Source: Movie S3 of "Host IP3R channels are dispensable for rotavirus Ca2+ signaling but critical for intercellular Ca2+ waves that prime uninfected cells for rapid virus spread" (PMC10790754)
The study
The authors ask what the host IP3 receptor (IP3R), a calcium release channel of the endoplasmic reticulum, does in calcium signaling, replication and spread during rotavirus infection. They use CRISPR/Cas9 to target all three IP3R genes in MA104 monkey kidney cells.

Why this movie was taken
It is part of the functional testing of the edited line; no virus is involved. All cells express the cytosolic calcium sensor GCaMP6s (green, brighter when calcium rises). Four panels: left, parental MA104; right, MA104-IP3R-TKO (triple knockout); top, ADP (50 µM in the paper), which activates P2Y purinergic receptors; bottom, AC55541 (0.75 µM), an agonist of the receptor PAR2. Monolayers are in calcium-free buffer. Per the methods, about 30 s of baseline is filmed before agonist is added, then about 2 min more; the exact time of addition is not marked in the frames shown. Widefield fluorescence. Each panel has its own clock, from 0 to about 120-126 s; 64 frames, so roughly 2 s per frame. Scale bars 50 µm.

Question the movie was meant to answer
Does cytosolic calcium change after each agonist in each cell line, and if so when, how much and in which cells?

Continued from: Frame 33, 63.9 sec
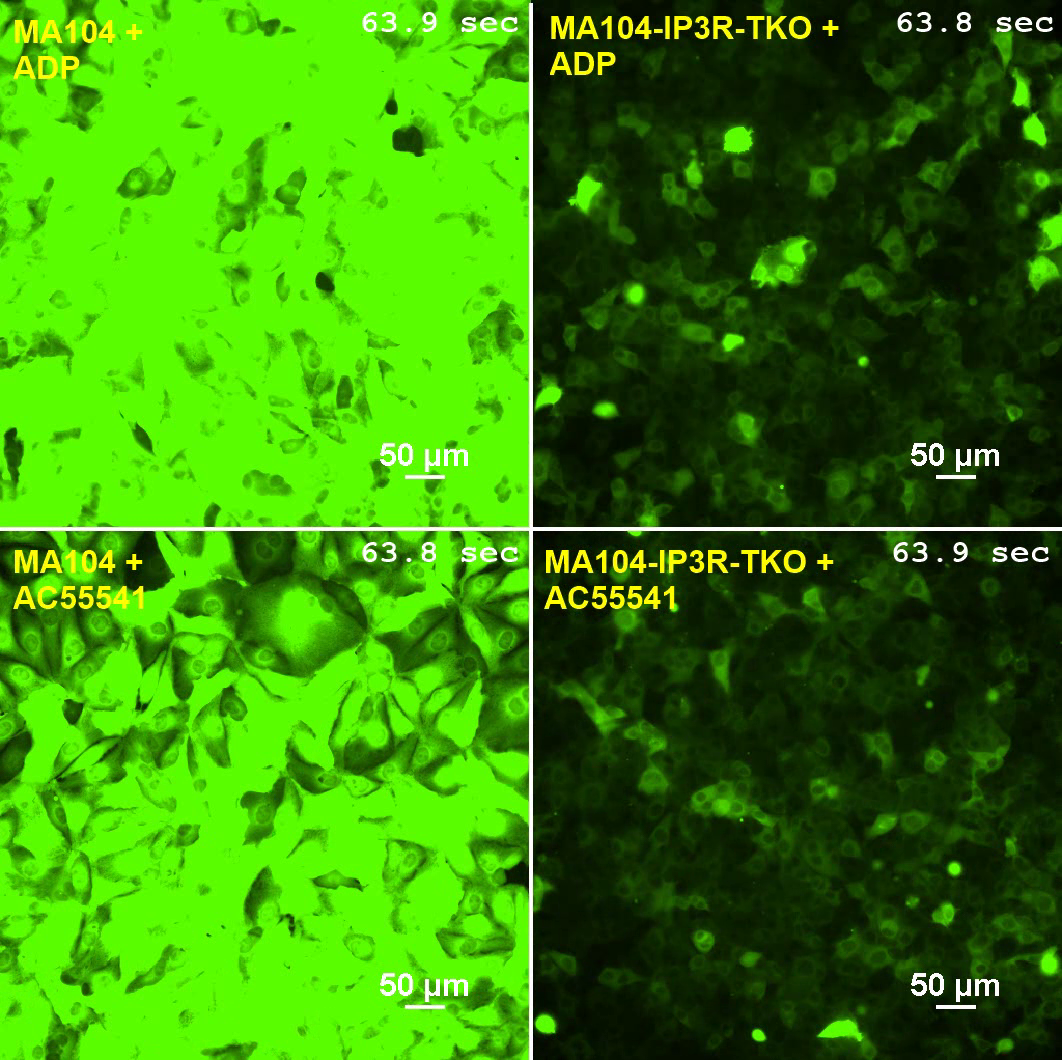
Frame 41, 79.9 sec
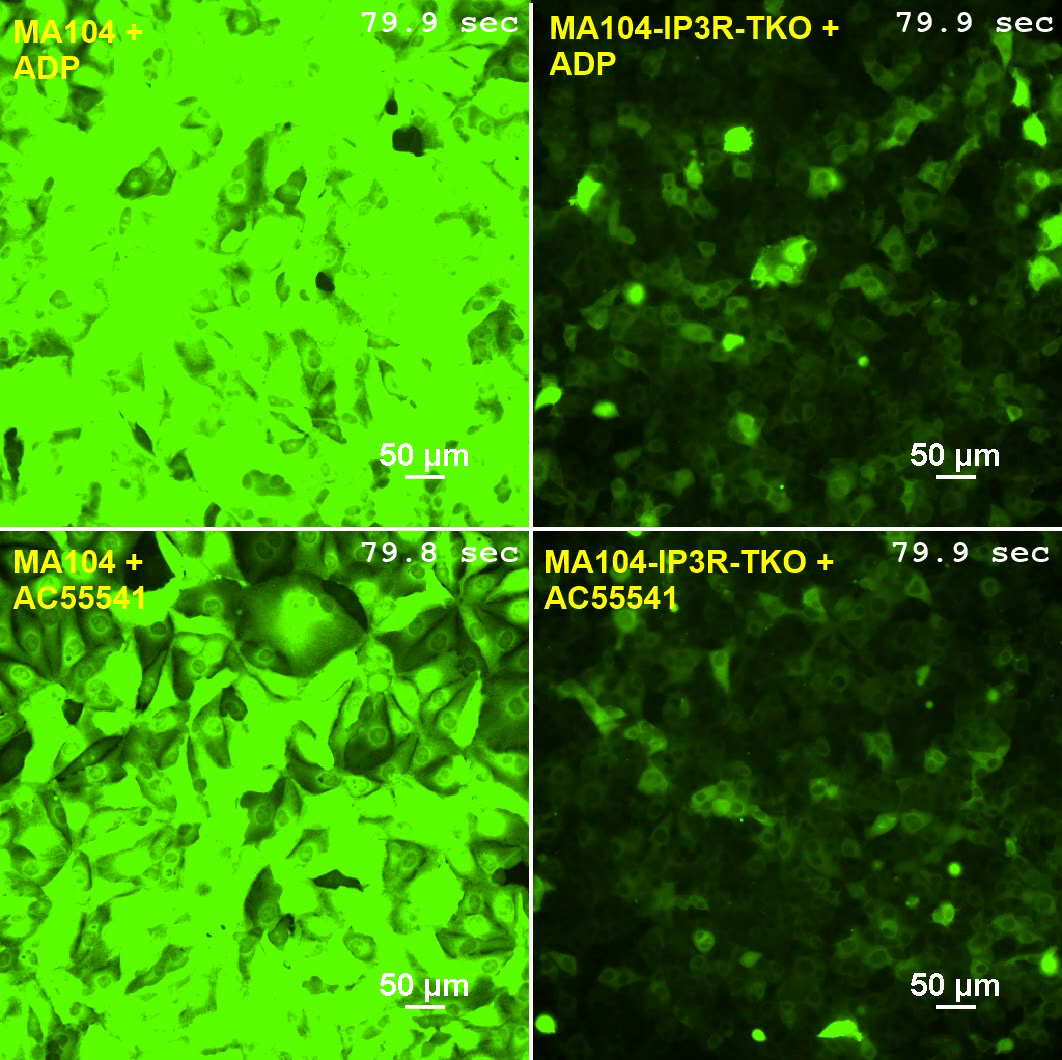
The parental cells are now mainly clearing calcium, far more slowly than they released it, but a few are releasing it again. In AC55541, cells that filled within one or two frames lose GCaMP6s signal over many seconds: several spread cells near the first responding edge darken, more nuclei emerge among the later responders, and the spindle-shaped cell falls almost to its starting level. This fits pumps working against fading release as IP3 is degraded or stores run down. GCaMP6s itself lets go of calcium in well under a second at 37 °C (PMC5138832), so it does not set this pace. At least one parental cell there flickers repeatedly, roughly every 8 s, so calcium can oscillate under PAR2 too.

In ADP, a cell that saturated early and had dimmed for about 25 s saturates again at about 78 s. This is a second release rather than a late first response, and cells near one edge do the same around 80 s. Most others remain saturated, which could hide further cycles.

The attached knockout cells still show no rise. If AC55541 arrived at about 52 s, they have had some 28 s, longer than nearly all parental recruitment took, so that field now gives real evidence for lost IP3R release. One knockout cell in ADP brightens modestly with a hazy outline, more likely loose material settling over it than calcium release.

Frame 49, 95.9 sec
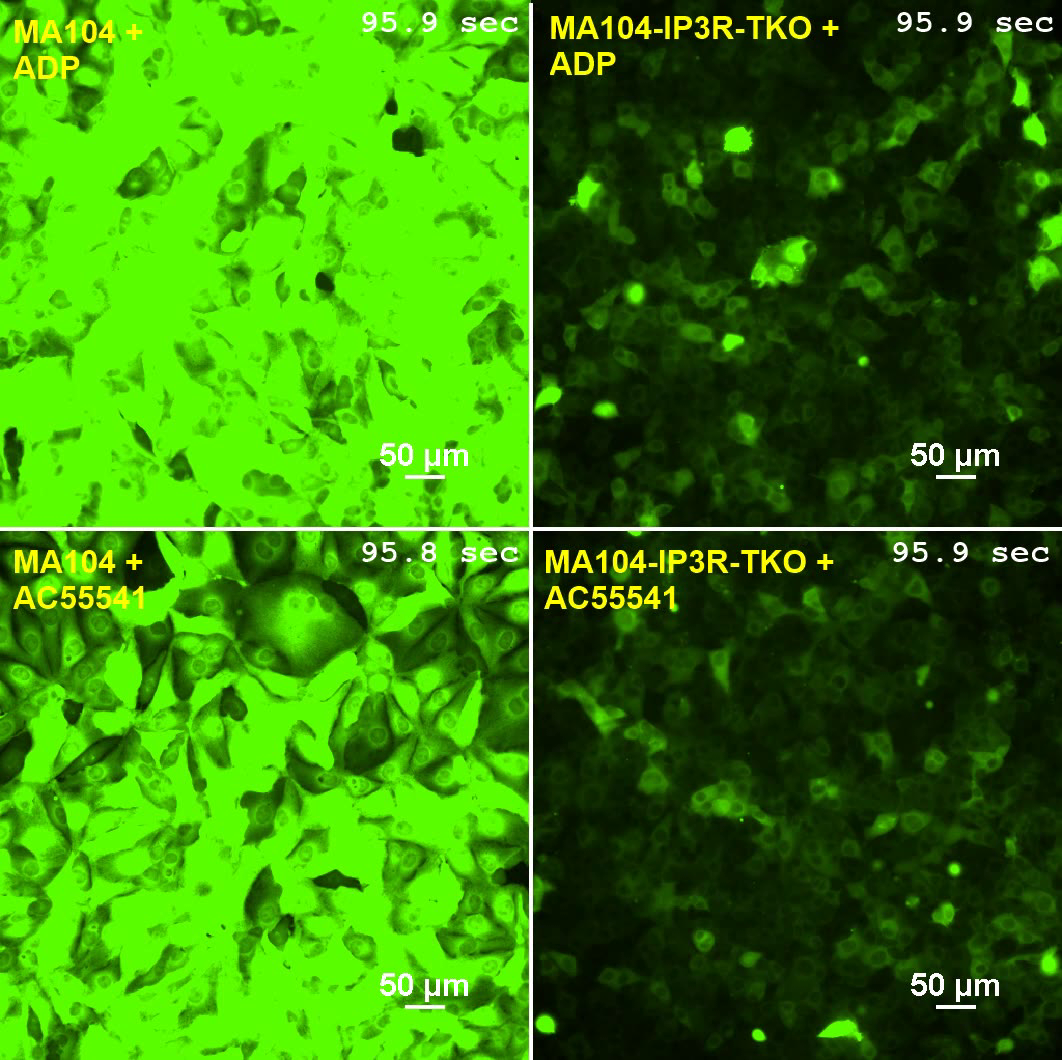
The parental cells are clearing calcium slowly overall, yet in AC55541 about nine of them begin a second release in these 16 s. Cells that had filled, dimmed and shown their nuclei brighten again at scattered places and different times, among them an angular cell near the first responding edge at about 86 s. Because these rises offset the cells still recovering, the monolayer's total GCaMP6s signal almost stops falling. Repeated release without external calcium means that SERCA must be recapturing part of what is released, and IP3R must recover from inhibition between cycles. Calcium cycling without membrane fluxes is known from HEK293 cells (PMC12341962).

The saturated centre of the very large cell shrinks gradually, probably staying bright longest because the cell is thickest there, so this need not mean a local store is still releasing. In ADP, a few more parental cells dim, including the one that refired near 78 s, while saturation hides most of the field.

Attached knockout cells neither rise nor oscillate, now about 66 s after the probable ADP addition and 44 s after the probable AC55541 addition. A simple delay is increasingly unlikely. These frames do not show that their ER stores are full, although HEK cells lacking all three IP3Rs kept normal ER content (PMC7072192); emptying the stores independently, for example with thapsigargin, would test that here.

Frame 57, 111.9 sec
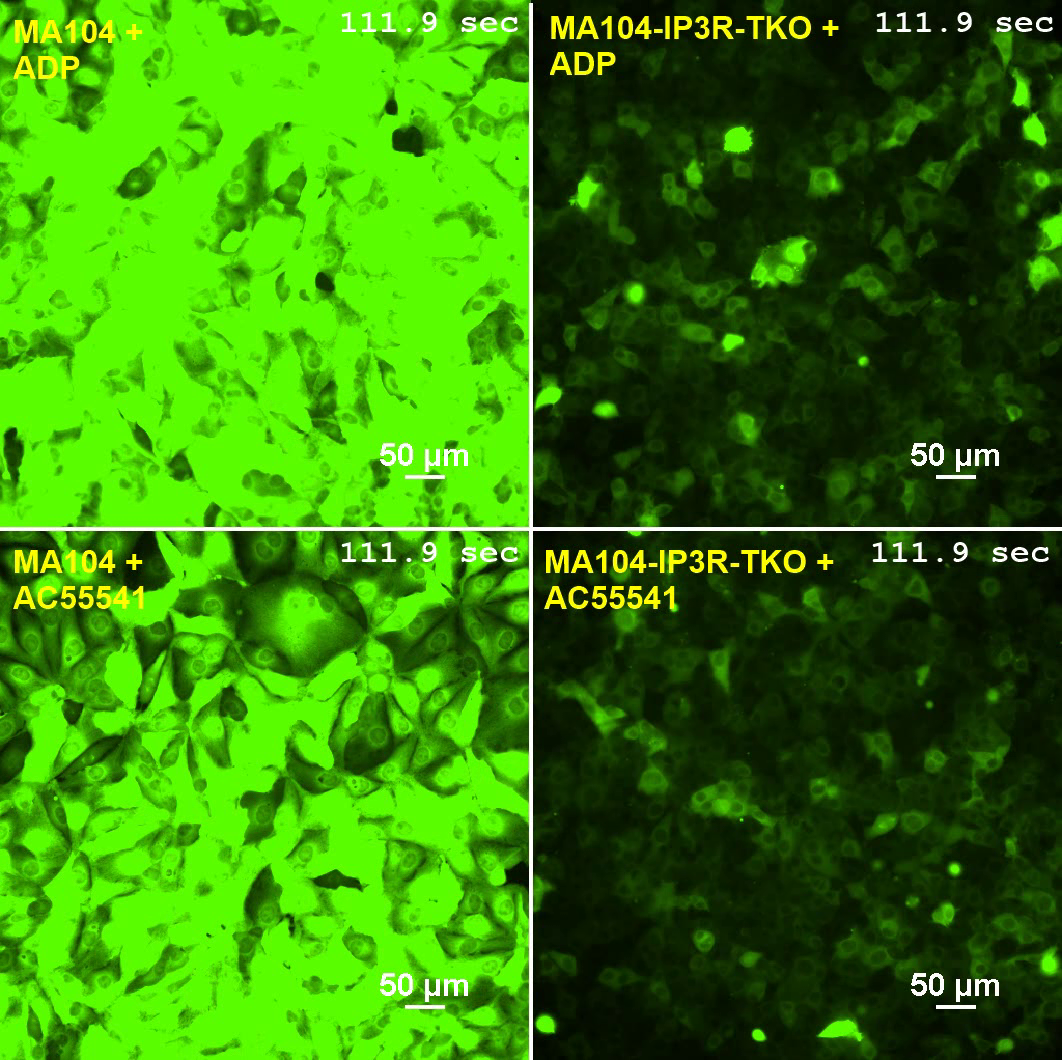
The parental cells are cycling calcium rather than simply recovering. In AC55541, about a dozen more cells that had dimmed begin a second release over these 16 s, scattered rather than in a wave, while others that refired earlier dim again and the very large cell changes little. Each cell therefore keeps its own rhythm, probably set by IP3 level and by how fast SERCA reloads its store. In ADP, the cell that refired near 78 s dims and then climbs to a third release by about 110 s, and another re-brightens gradually, while more outlines emerge elsewhere from saturation.

Because the buffer lacks calcium, store-operated entry cannot refill the ER, so the calcium for these later releases must be recaptured from the cytosol or left from the first. The monolayer as a whole loses only about 1% of its signal, so persistent brightness is probably the sum of residual release, reuptake and slow export by plasma-membrane pumps. GCaMP6s binds calcium tightly and the display is clipped, so a large fall from the peak could also still look saturated.

Attached knockout cells remain steady in both fields, roughly 82 s after the probable ADP addition and 60 s after the probable AC55541 addition, without a first release or any cycling, still consistent with lost IP3R release.

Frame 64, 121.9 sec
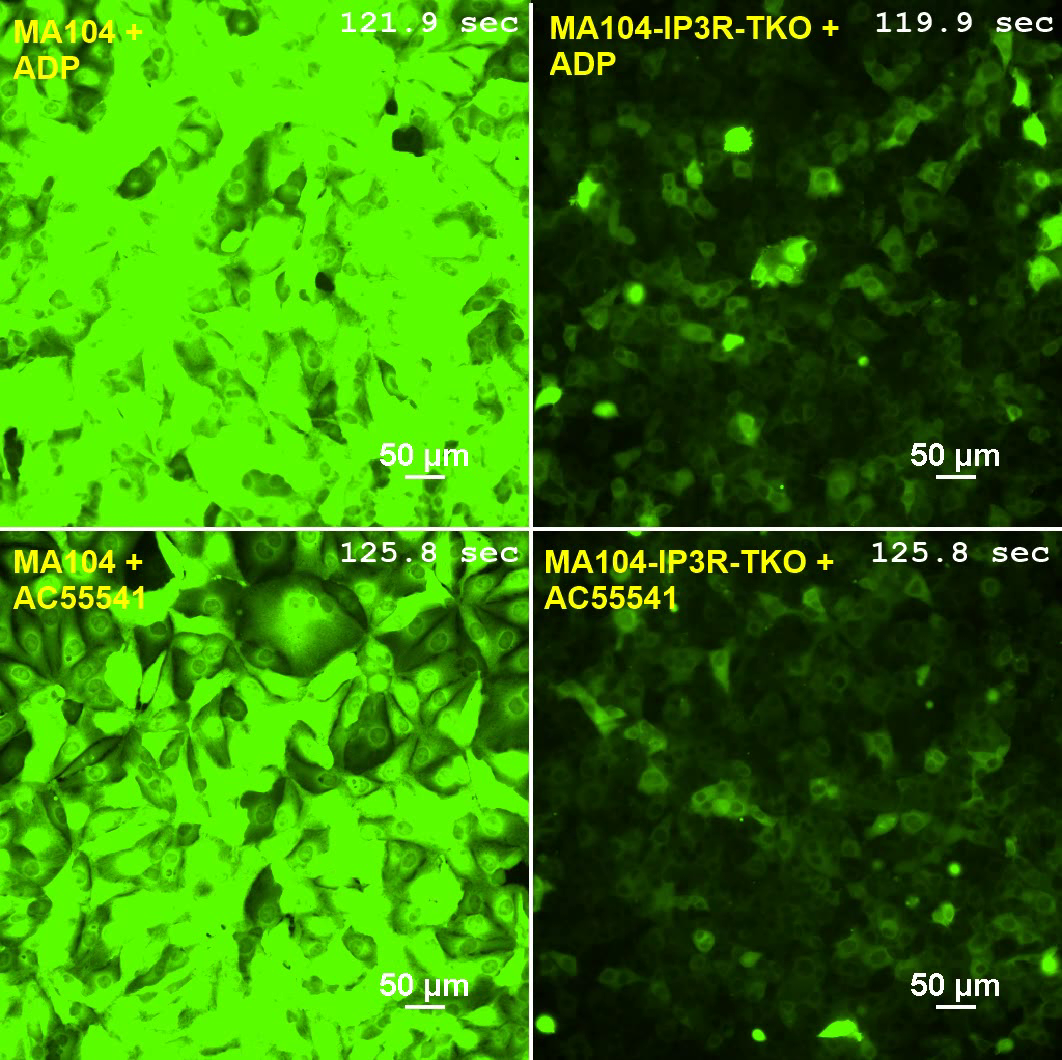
The parental monolayers end with most cells recovering slowly and scattered cells still releasing calcium. In AC55541, the spindle-shaped cell that was dark among bright neighbours at 111.9 s climbs back to saturation by about 124 s. It had already fired by about 46 s and returned almost to its starting level by about 80 s, so this is a second full release after a long rest, and its ER had evidently reloaded without external calcium. Several other parental cells in AC55541 brighten again in the same seconds. In ADP, a cell that had dimmed steadily since its first response re-saturates at about 120 s. Such intervals of many seconds to more than a minute suggest that each cell's IP3 supply and store refilling, rather than a shared signal, set the timing; ATP from neighbours could also contribute.

Attached knockout cells end without a rise, about 90 s after the probable ADP addition and 74 s after the probable AC55541 addition; the ADP panels stop near 120 s. Whole monolayers that neither respond nor cycle cannot be explained by occasional slow cells. With two receptors failing alike, loss of IP3R-mediated release is the simplest explanation, provided agonist arrived and the stores were filled, neither of which is shown directly.

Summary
In parental MA104 cells, ADP and AC55541 reach the same calcium store through different receptors. P2Y receptors and PAR2 normally activate phospholipase C through Gq; the resulting IP3 opens IP3R, and ER calcium enters the cytosol. All four monolayers were quiet until about 30 s. In ADP, most parental cells began to rise between 31.9 and 33.9 s, and nearly all saturated GCaMP6s by 35.9-37.9 s. In AC55541, parental cells began responding at 35.8 s along one edge; recruitment crossed most of the monolayer by 47.8 s, with stragglers to about 64 s. Parental cells then dimmed slowly and incompletely, probably as SERCA and plasma-membrane pumps outpaced release, but scattered cells in both fields released calcium again, from about 50 s to the end. Attached knockout cells showed no rise and no cycling after either agonist. Sudden dimming probably marks the arrival of agonist solution: about 29 s for knockout cells in ADP, 30-34 s for parental cells in AC55541, but only 52-58 s for knockout cells in AC55541.

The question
The movie clearly answers when calcium rises and in which cells, but only partly how much. Nearly all parental cells respond: ADP at 33.9 s, AC55541 from 35.8 s and extensively by 47.8 s. Clipped brightness hides parental peaks, but most parental areas brighten at least threefold. After the dimming, attached knockout cells stay level or decline to the final frames (119.9 s for ADP, 125.8 s for AC55541); only loose or settling bright material brightens. In AC55541 the knockout test really starts at about 52 s, leaving 74 s of silence. Failure after both agonists supports loss of IP3R-mediated release, but unmarked addition times and untested store filling leave that mechanism inferred. Thapsigargin and IP3R re-expression would test it.

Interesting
First, ADP recruits parental cells within a few seconds, whereas AC55541 recruits them over more than ten seconds, away from one edge. The dimming that precedes the response starts at that same edge, so agonist arrival probably sets the direction. The dimming crosses in about 4 s and the response in about 8 s, so receptor density, agonist build-up or released ATP may add to the delay. Uniform perfusion, dose series, apyrase and gap-junction blockers would separate these.

Second, some parental cells fire again without external calcium: roughly thirty in AC55541 and about ten in ADP. Intervals range from about 8 s to more than a minute, and a spindle-shaped cell returns nearly to rest before a second full release. I am confident of the repeats; recapture by SERCA is the likely supply. Saturation may hide more. A low-affinity sensor alongside an ER calcium sensor would show how release and refilling alternate.

Third, the knockout fields contain very bright rounded cells, some of which shift or vanish during the disturbances. They could be dying, weakly attached or high expressers; a link to IP3R loss is only a guess from these few fields. Viability dyes, adhesion assays, independent clones and a calcium-insensitive expression marker would test it.

